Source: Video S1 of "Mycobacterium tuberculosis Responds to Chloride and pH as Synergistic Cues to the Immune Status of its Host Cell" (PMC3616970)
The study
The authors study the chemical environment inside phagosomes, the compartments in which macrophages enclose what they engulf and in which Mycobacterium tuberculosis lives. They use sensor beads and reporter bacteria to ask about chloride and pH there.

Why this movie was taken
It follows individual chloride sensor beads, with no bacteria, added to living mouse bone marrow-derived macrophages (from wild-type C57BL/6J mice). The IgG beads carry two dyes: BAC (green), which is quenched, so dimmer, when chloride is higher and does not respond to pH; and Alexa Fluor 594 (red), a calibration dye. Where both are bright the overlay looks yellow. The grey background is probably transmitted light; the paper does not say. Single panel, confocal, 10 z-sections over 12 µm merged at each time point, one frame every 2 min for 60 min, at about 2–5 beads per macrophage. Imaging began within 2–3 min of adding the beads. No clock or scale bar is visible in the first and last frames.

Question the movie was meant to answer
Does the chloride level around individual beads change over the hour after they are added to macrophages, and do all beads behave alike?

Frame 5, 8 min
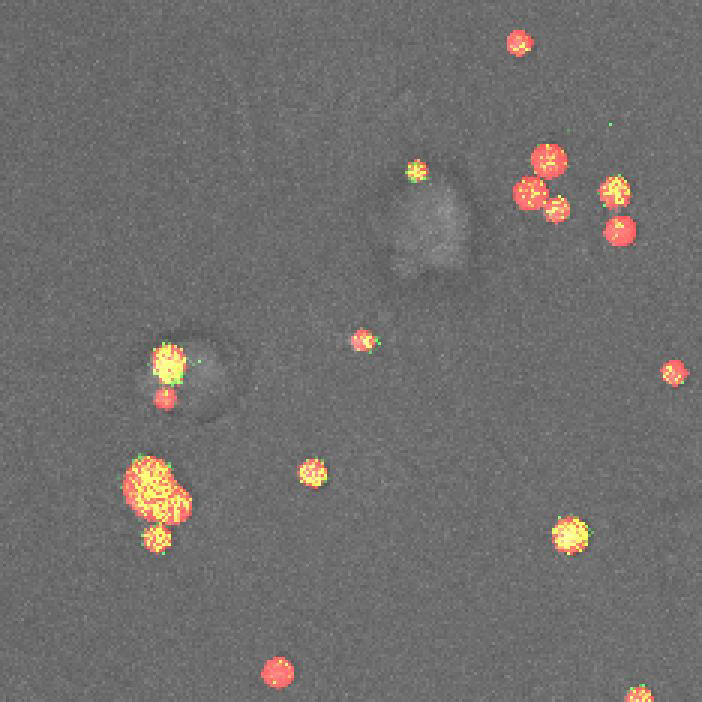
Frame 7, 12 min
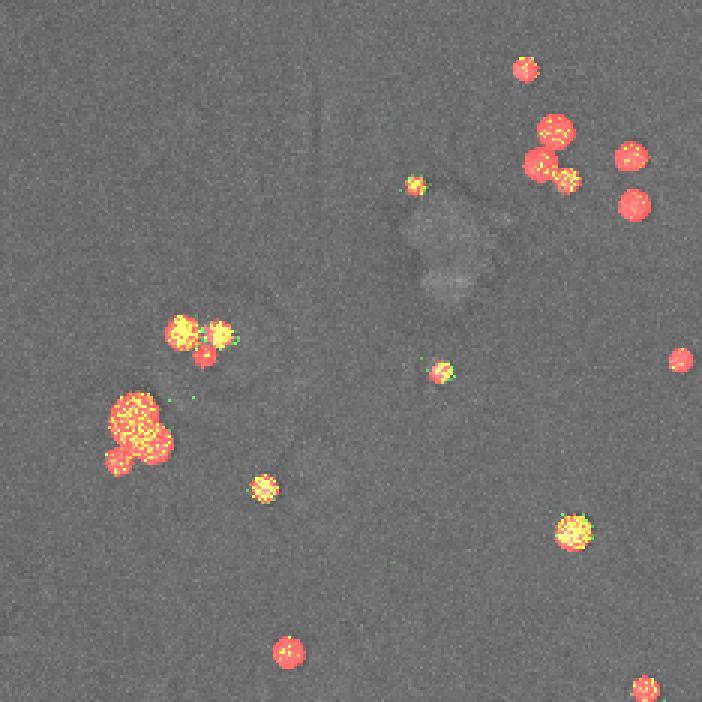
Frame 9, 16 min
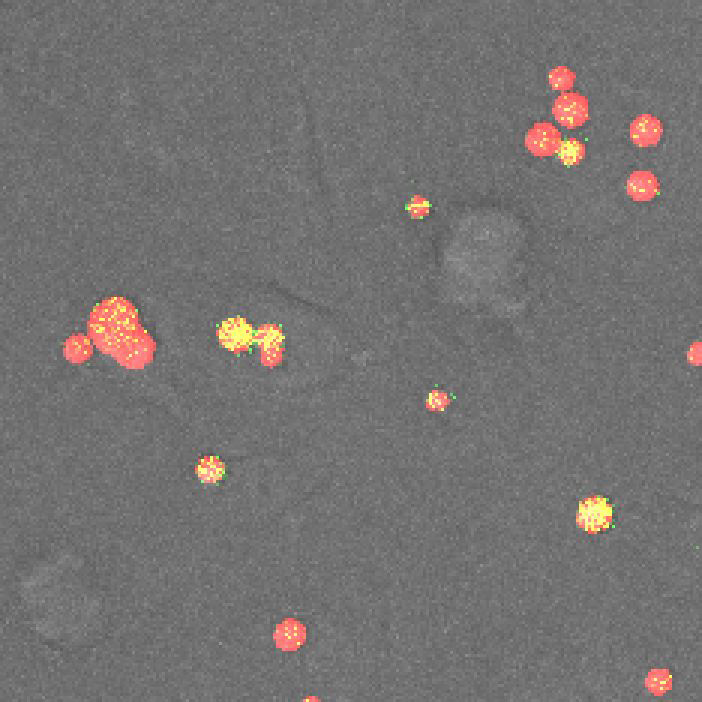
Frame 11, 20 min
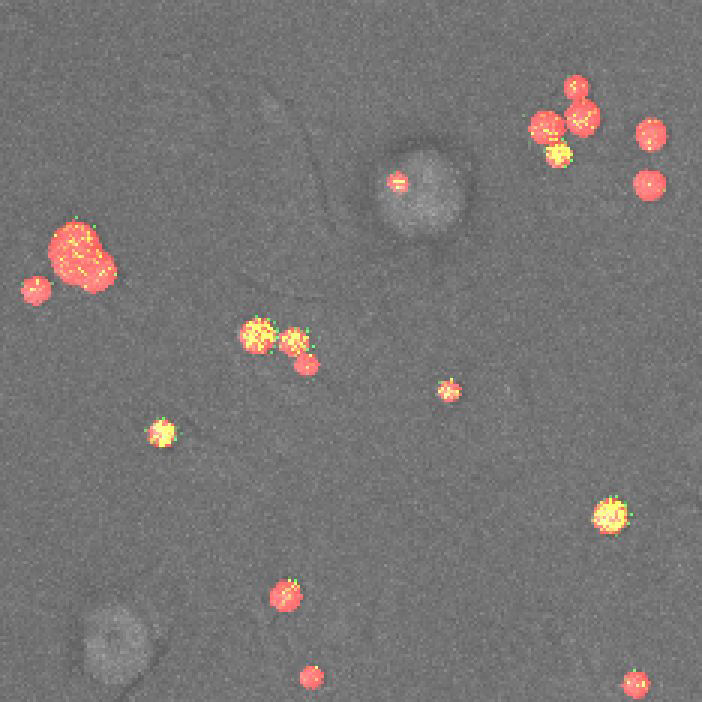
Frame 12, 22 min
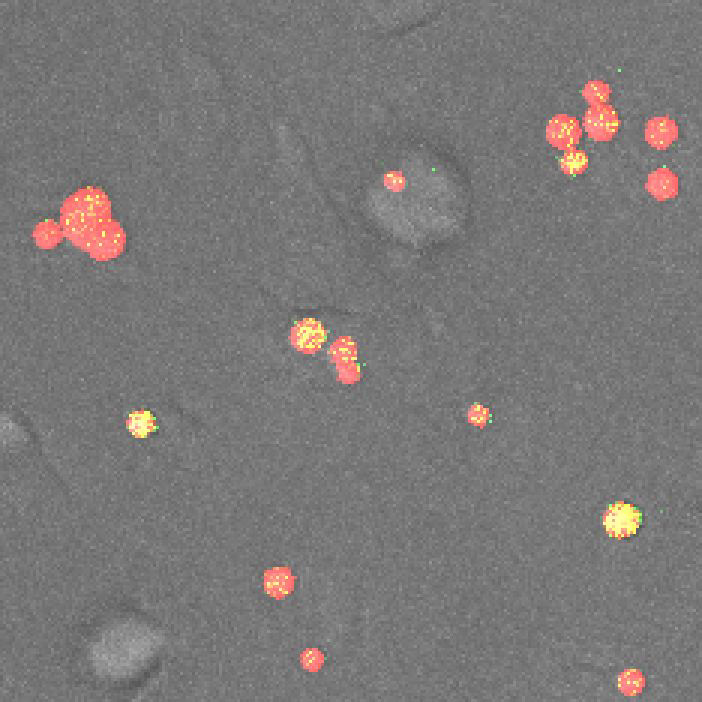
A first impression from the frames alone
One bead partly quenches, recovers twice, then drops almost completely within 4 min. This bead loses BAC by 12 min, regains it to 20 min, falls near 26 min, is bright again at 30-44 min, then is nearly pure Alexa at 48 min and stays so to 60 min. Its touching neighbours do not follow, so whole-field focus is unlikely. A compartment that repeatedly exchanges contents (transient fusion and fission) or remains partly open before it commits would fit (inference).

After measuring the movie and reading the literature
One bead flickers before its late chloride rise
One of 15 sensor beads tracked in a macrophage culture dimmed partly and recovered twice over about 40 minutes before its chloride signal rose sharply within 4 minutes; the paper already plots a line that matches this bead, without discussing the flicker.

Macrophages were given beads whose green dye dims as chloride rises. Most beads in the upper group dimmed within 8-14 minutes and stayed dim. One small bead did not. Followed through all 31 frames, it dimmed by about half at 8-10 min, recovered by 20 min, dimmed further at 26 min, recovered by 32 min, and between 44 and 48 min lost nearly all its green signal for good. The first reader's description is right, with the first dip slightly earlier. A further small dip at 36 min is near noise.

It is one bead: 1 of 15 well-tracked beads has two recoveries above 0.2 on our scale, and none of 27 media-only beads has any. Its neighbours do not follow it, and before the final drop the swings are unrelated to its displayed size, red signal or distance to neighbours. What cannot be tested here comes first in judging the cause: depth is lost in the merged sections, and no marker shows whether the bead was sealed inside.

The paper already plots what appears to be this bead. The red line of Fig 1C rises and falls with it (Spearman 0.94; 0.87 before the final drop, while seven other beads reach at most 0.45). On that scale the early swings span about 1.0 to 1.5, and the final step goes from 1.16 to 2.9. The display exaggerates the early swings. The text reports heterogeneity and a low-chloride subset, not reversals.

The likeliest cause is ordinary but inferred (about 40%): a bead held by the cell with varying partial enclosure and taken in late. Its final step resembles that of a late bead in Fig 1F, where chloride and acidification step together, and the single abrupt drop seen with pH beads in other cells. Against simple exposure to medium, the bead is below the media range in 13 of 19 frames; but a steadily bright bead in the same movie is also below it in 22 of 31, so levels in the two movies are not comparable. Another late line in Fig 1C lacks such swings. Optical error in the partial dips is nearly as likely (about 35%): one BAC trace in Fig 1F jumps for a single frame without losing acidity.

Fusion and fission in a sealed compartment is not excluded and not supported. The original z-stacks and an impermeant outside quencher would decide. The flicker is real in this one bead, already plotted, and of modest interest.

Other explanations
1. Optical or sampling error in the partial swings (axial motion, colour offset between 364 and 594 nm, neighbour shading), then a real late switch: about 35%. For: merged z, clipped red, small swings in the authors' ratio (about 1.0 to 1.5); in Fig 1F the black BAC trace jumps for one frame at 26 min while pHrodo stays acid (not ratioed). Against: dips last 2-4 frames, appear in the ratio, and do not follow area, displayed red or neighbour gap. Axial position is untested.
2. A sealed early phagosome with repeated fusion and fission: about 13%. For: reversible partial quench below the media level. Against: nothing shows sealing; no marker.
3. Fluctuating chloride transport or proton pumping in a closed phagosome: about 10%. For: adding bafilomycin lowers the ratio again (Fig S3B), so reversal is possible. No pH reading on this bead.
4. Identity swap between touching beads: about 2%. Constant size, followed by eye and by tracking; the matching published line agrees.

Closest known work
Nearest: PMC3616970 (source, opened): plots the matching trace. Left as new: only the remark that the low phase contains two recoveries.
PMC2699028 (opened): single FITC beads show one abrupt 3-5 min drop taken to follow sealing. Same: abrupt single-bead switch. Differs: pH, epithelial cells and fibroblasts, no repeated dips described in the passages read.
PMC9040869 (opened): tracked M. tuberculosis in macrophages both gains and loses LysoTracker. Same: reversible compartment state. Differs: bacteria, acidity, 30 min intervals.
PMC4004979 and PMC5897098 (search results only): Rab20-delayed maturation; incompletely sealed phagosomes on Candida hyphae.
No paper on flickering chloride in one phagosome came up in the searches made.

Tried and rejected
Not supported: bleaching (media beads fade without rebounds); whole-field change (-0.17 with neighbours); neighbour gap (-0.15); swap.
Went against my reading: bead below the media minimum in 13 of 19 frames, so the claim that it sits at the medium level was dropped; bead 15 shows that cross-movie levels are unreliable; the third dip is near noise; correlation of BAC with displayed red over all frames is 0.40 and with the blue (grey) level -0.54, although both vanish in frames 5-23; gap vs BAC over all frames -0.46; bead speed vs size of BAC change -0.39. Bead 6 also trips one recovery above 0.2, not above 0.25, within its quenched phase. The S3 right-edge bead resembles Fig 1F's orange bead, but identity was not claimed. One plot failed; its numbers printed.

